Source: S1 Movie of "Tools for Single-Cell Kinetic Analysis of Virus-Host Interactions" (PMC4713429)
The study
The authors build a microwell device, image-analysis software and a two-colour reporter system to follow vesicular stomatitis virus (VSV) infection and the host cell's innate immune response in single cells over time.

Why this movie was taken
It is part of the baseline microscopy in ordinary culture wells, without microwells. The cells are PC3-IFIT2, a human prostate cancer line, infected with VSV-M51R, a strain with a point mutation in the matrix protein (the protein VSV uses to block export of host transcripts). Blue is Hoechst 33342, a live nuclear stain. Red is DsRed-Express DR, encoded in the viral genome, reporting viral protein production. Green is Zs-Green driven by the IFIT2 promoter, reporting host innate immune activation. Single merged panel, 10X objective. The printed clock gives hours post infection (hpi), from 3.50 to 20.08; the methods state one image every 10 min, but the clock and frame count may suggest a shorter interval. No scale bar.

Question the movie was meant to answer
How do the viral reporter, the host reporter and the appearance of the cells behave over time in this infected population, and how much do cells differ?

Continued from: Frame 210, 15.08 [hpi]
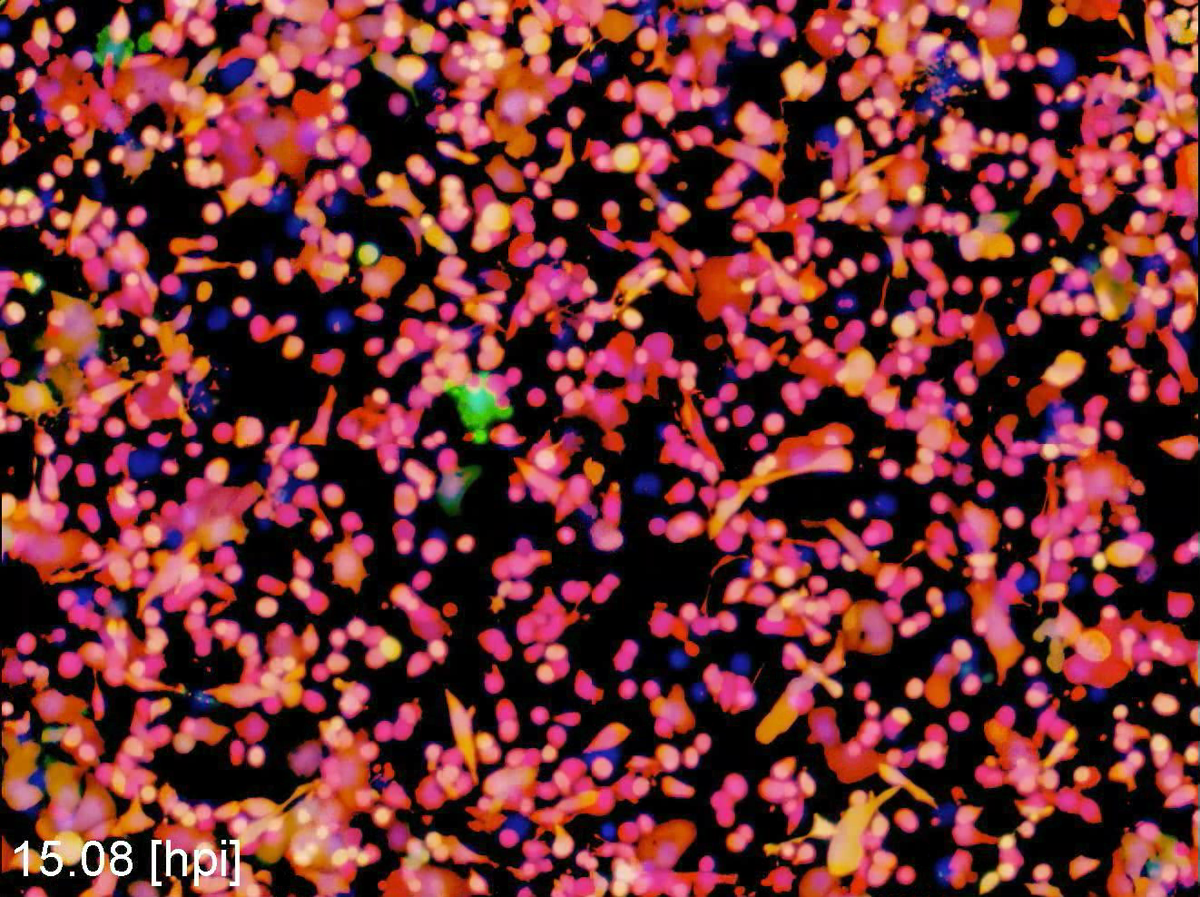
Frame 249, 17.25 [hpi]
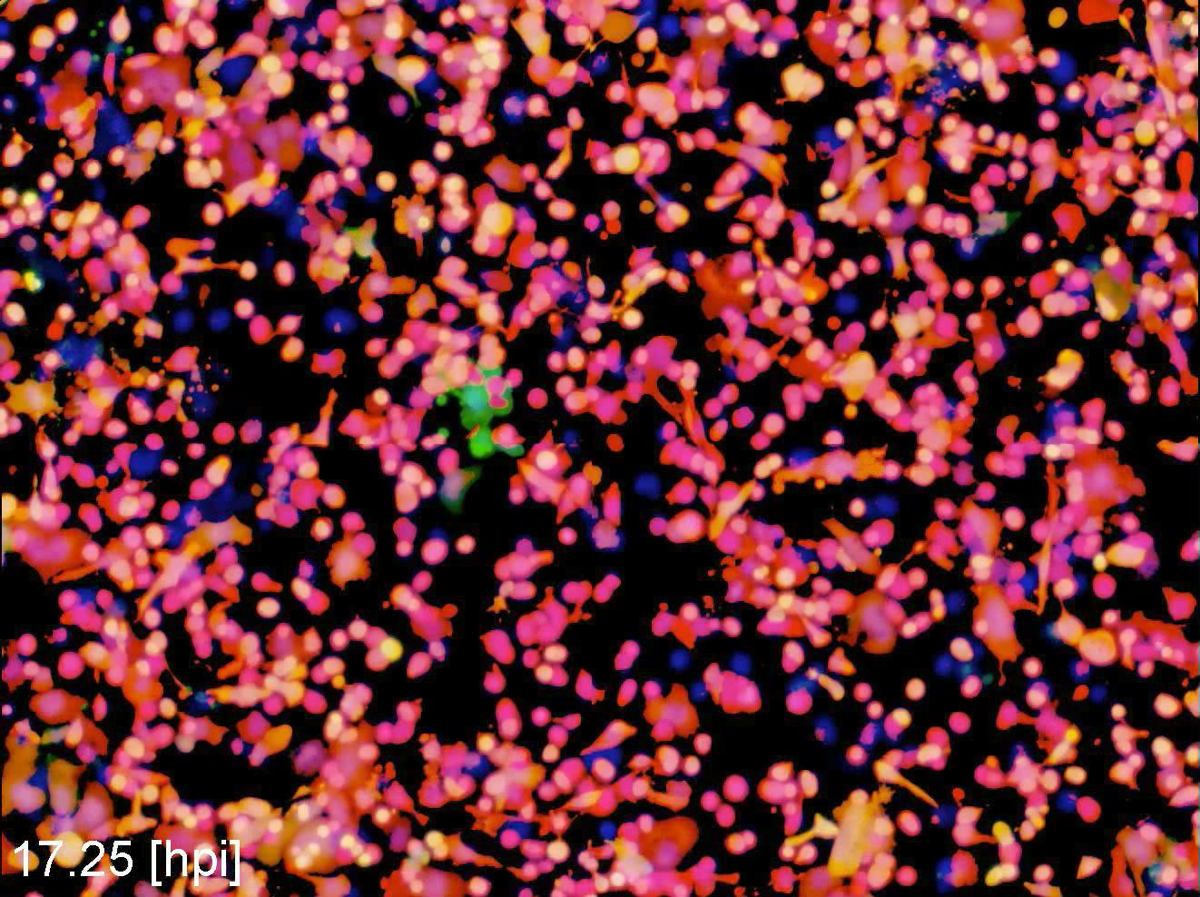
Cell death is now taking large, spread cells that had held out, and several inflate before they go. The club-shaped bulge, which had been growing since about 14 hpi, vanishes with its cell's reporter between 15.26 and 15.42, as does the lobed DsRed cell beside the long curved one, leaving Hoechst-stained nuclei. Slow ballooning followed by loss within minutes fits a weakened cortex and then sudden membrane rupture. So compact rounding is not an obligatory step before loss, but swelling preceded it in both.

The long curved shape stays smooth until about 16.75 hpi. Then one half blebs and beads within ten minutes, suggesting apoptotic-type cortical failure, while the other half remains a smooth double-positive spindle. It was therefore probably two cells lying end to end. A nearby mushroom-shaped double-positive cell loses DsRed by 16.5 but keeps dim ZsGreen until about 16.7. The lag lasts several images, so it is too long to be leakage caught between channel exposures; unequal retention or two overlapping cells could explain it.

The brightest ZsGreen cell, lobed for over two hours, still retains its reporter, whereas the other lobed ZsGreen cell fades to specks by 17.25. Blebbing therefore precedes leakage by variable delays. Most small round cells persist, and about 95% of nuclei still carry DsRed.

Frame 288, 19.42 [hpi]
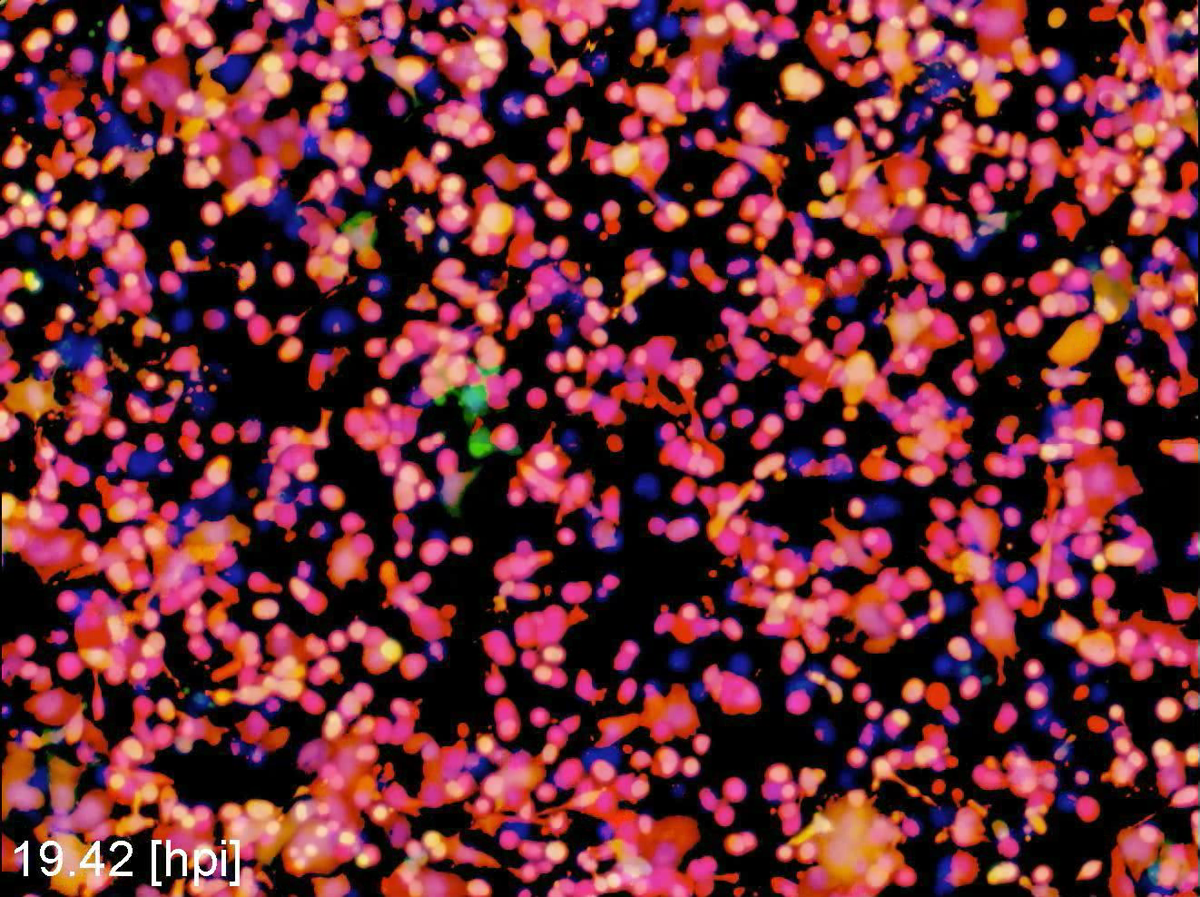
Death continues cell by cell, and several cells now show blebbing or beading leading to loss of contents. The beaded half of the long curved shape dims by 17.58 hpi and has lost most reporter by 18.0, leaving Hoechst-stained nuclei, while the other half persists as a double-positive spindle. Another double-positive cell lobes by about 18.67 and is reduced to fragments by 19.42. Both fit cortical failure followed by membrane rupture within about an hour.

Other cells take longer. One double-positive cell lobes by 18.0, then pushes out a smooth balloon that is still enlarging at 19.42, with no obvious Hoechst. This is probably a cytoplasm-filled bleb whose membrane remains sealed. A broad DsRed cell has likewise been inflating since about 17.8, without yet losing its contents. The brightest ZsGreen cell shrinks into separate lobes but keeps some reporter more than four hours after blebbing, again showing variable delay.

Most small round cells persist, and about 94% of nuclei still carry DsRed. Because their DsRed is destabilised, its retention suggests either continued viral protein synthesis or failing protein turnover; the merged image cannot separate these.

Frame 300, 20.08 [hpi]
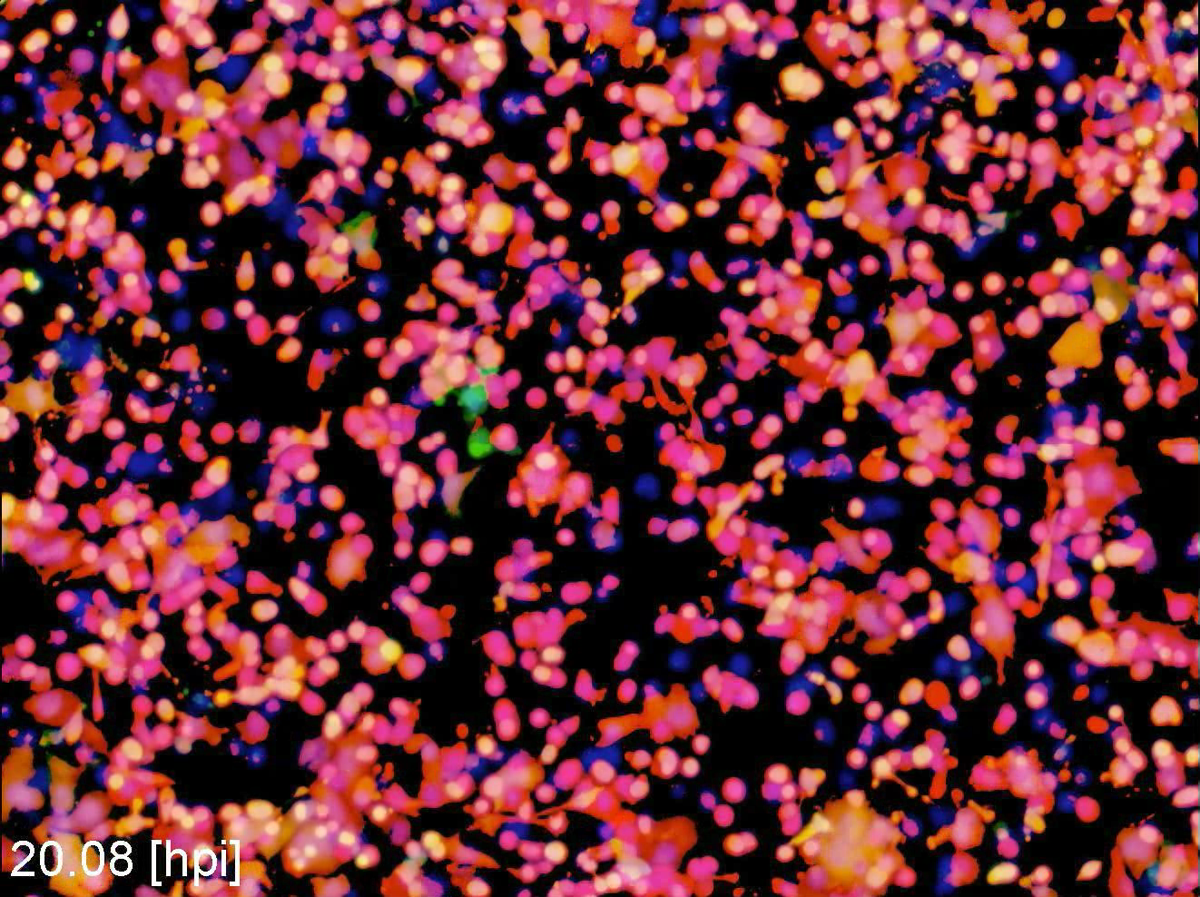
The population is still losing single cells abruptly while the DsRed-positive majority barely changes: about 94% of nuclei still carry DsRed, against about 5% that are Hoechst-only. A large, broad DsRed cell, inflating since about 17.8 hpi, loses its signal between 19.42 and 19.50, leaving Hoechst signal and fragments. A smaller bulge on another cell collapses in the same five minutes. Slow swelling and then loss between two images fit membrane rupture, although detachment of part of the cell cannot be excluded.

The smooth balloon becomes angular by 19.67 but stays bright. Its membrane is probably still largely sealed, and its shape is perhaps now set by residual attachments or neighbours. The brightest ZsGreen remnants also persist.

Just below them, the ZsGreen-rich spindle narrows, and its DsRed looks relatively stronger again. This is not a new infection: that cell has carried DsRed since about 7 hpi, lost it faster than ZsGreen around midmovie, and is now shrinking. So one responder may have restrained viral expression for a few hours, and the first responder avoided obvious DsRed until it died; neither shows lasting protection of the cell. Reporter onset, cell shape and loss vary between cells by many hours; differences in viral dose, replication or host state could contribute, but this movie cannot rank them.

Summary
VSV-M51R infects a PC3 layer in which each cell sets viral amplification against its own alarm: VSV replication drives DsRed, while sensing of viral RNA, known from other work, drives the IFIT2 promoter and ZsGreen. At 3.5 hpi neither reporter shows. ZsGreen appears in one cell by about 4.4 hpi and DsRed in another near 4.9. DsRed then rises from about 5% of nuclei at 5.6 hpi to 80% at 6.9 and 92% at 7.75, without spreading outward from early cells, so most were probably infected by the inoculum. A few early responders show ZsGreen first, and most of these gain DsRed within hours. The main course is the reverse: cells express DsRed first, and most add clear ZsGreen later, typically about 2.4 hours behind. Many cells look compact or rounded, while others stay spread or spindle-shaped for hours. A few bleb by 7.75 hpi. From about 11 hpi more cells bleb or slowly balloon and then abruptly lose both reporters, leaving Hoechst-stained nuclei or fragments. This loss stays limited: about 94% of nuclei still carry DsRed at 20.08 hpi. IFIT2 activation gives no obvious lasting protection.

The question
The movie answers most of this. Viral expression is fast and widespread (3.50 against 7.75), ZsGreen-only cells are few, and the host response builds in already DsRed-positive cells between about 8 and 13 hpi. Cells differ by many hours in onset, and in shape and fate: some look rounded, some stay spread, some bleb, and others balloon before sudden loss (12.92 to 20.08). Hoechst does not fade, and the study's companion plots address the rest: about 90% of cells become double-positive with M51R by 16.67 hpi, about 2% with wild-type VSV at 17.67 despite strong DsRed, and mock cultures stay near 1% ZsGreen-positive. DsRed spillover is therefore minor, and the broad response depends on the virus carrying M51R. Those cultures may not match this one in timing, and nothing here explains why cells differ.

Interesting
1. The first cell to show ZsGreen, at about 4.4 hpi, becomes the brightest, keeps crawling while the layer slows, rounds by about 11 and blebs from about 14.5, all without obvious DsRed. Early IFIT2 activation may hold viral expression down yet accompany apoptosis, or undetected virus may kill. The track and blebbing are fairly certain; the cause is a guess. A caspase reporter, caspase inhibition and viral RNA staining would test this.

2. One clump of nuclei stays Hoechst-only throughout, and a few others stay so for most of the movie, while almost all of the roughly 70 Hoechst-only nuclei at 7.75 hpi are later overtaken by reporter. By the end, some Hoechst-only nuclei are remains of cells that lost their reporters, including one of a pair. The clump could be resistant, uninfected or dead; if alive, its lack of ZsGreen suggests weak interferon signalling between cells. Persistence is fairly certain, identity is not. A viability dye, viral RNA staining and added interferon would distinguish these.

3. Most cells keep DsRed for over 12 hours while ballooned neighbours lose theirs within minutes. PC3 cells are reported to resist killing by both wild-type and M51R VSV (PMC12846485), which fits; stalled protein turnover could also preserve DsRed. Confidence is moderate, because not every cell could be tracked. Impermeant dye with single-cell tracking, plus translation or proteasome inhibitors, would test this.

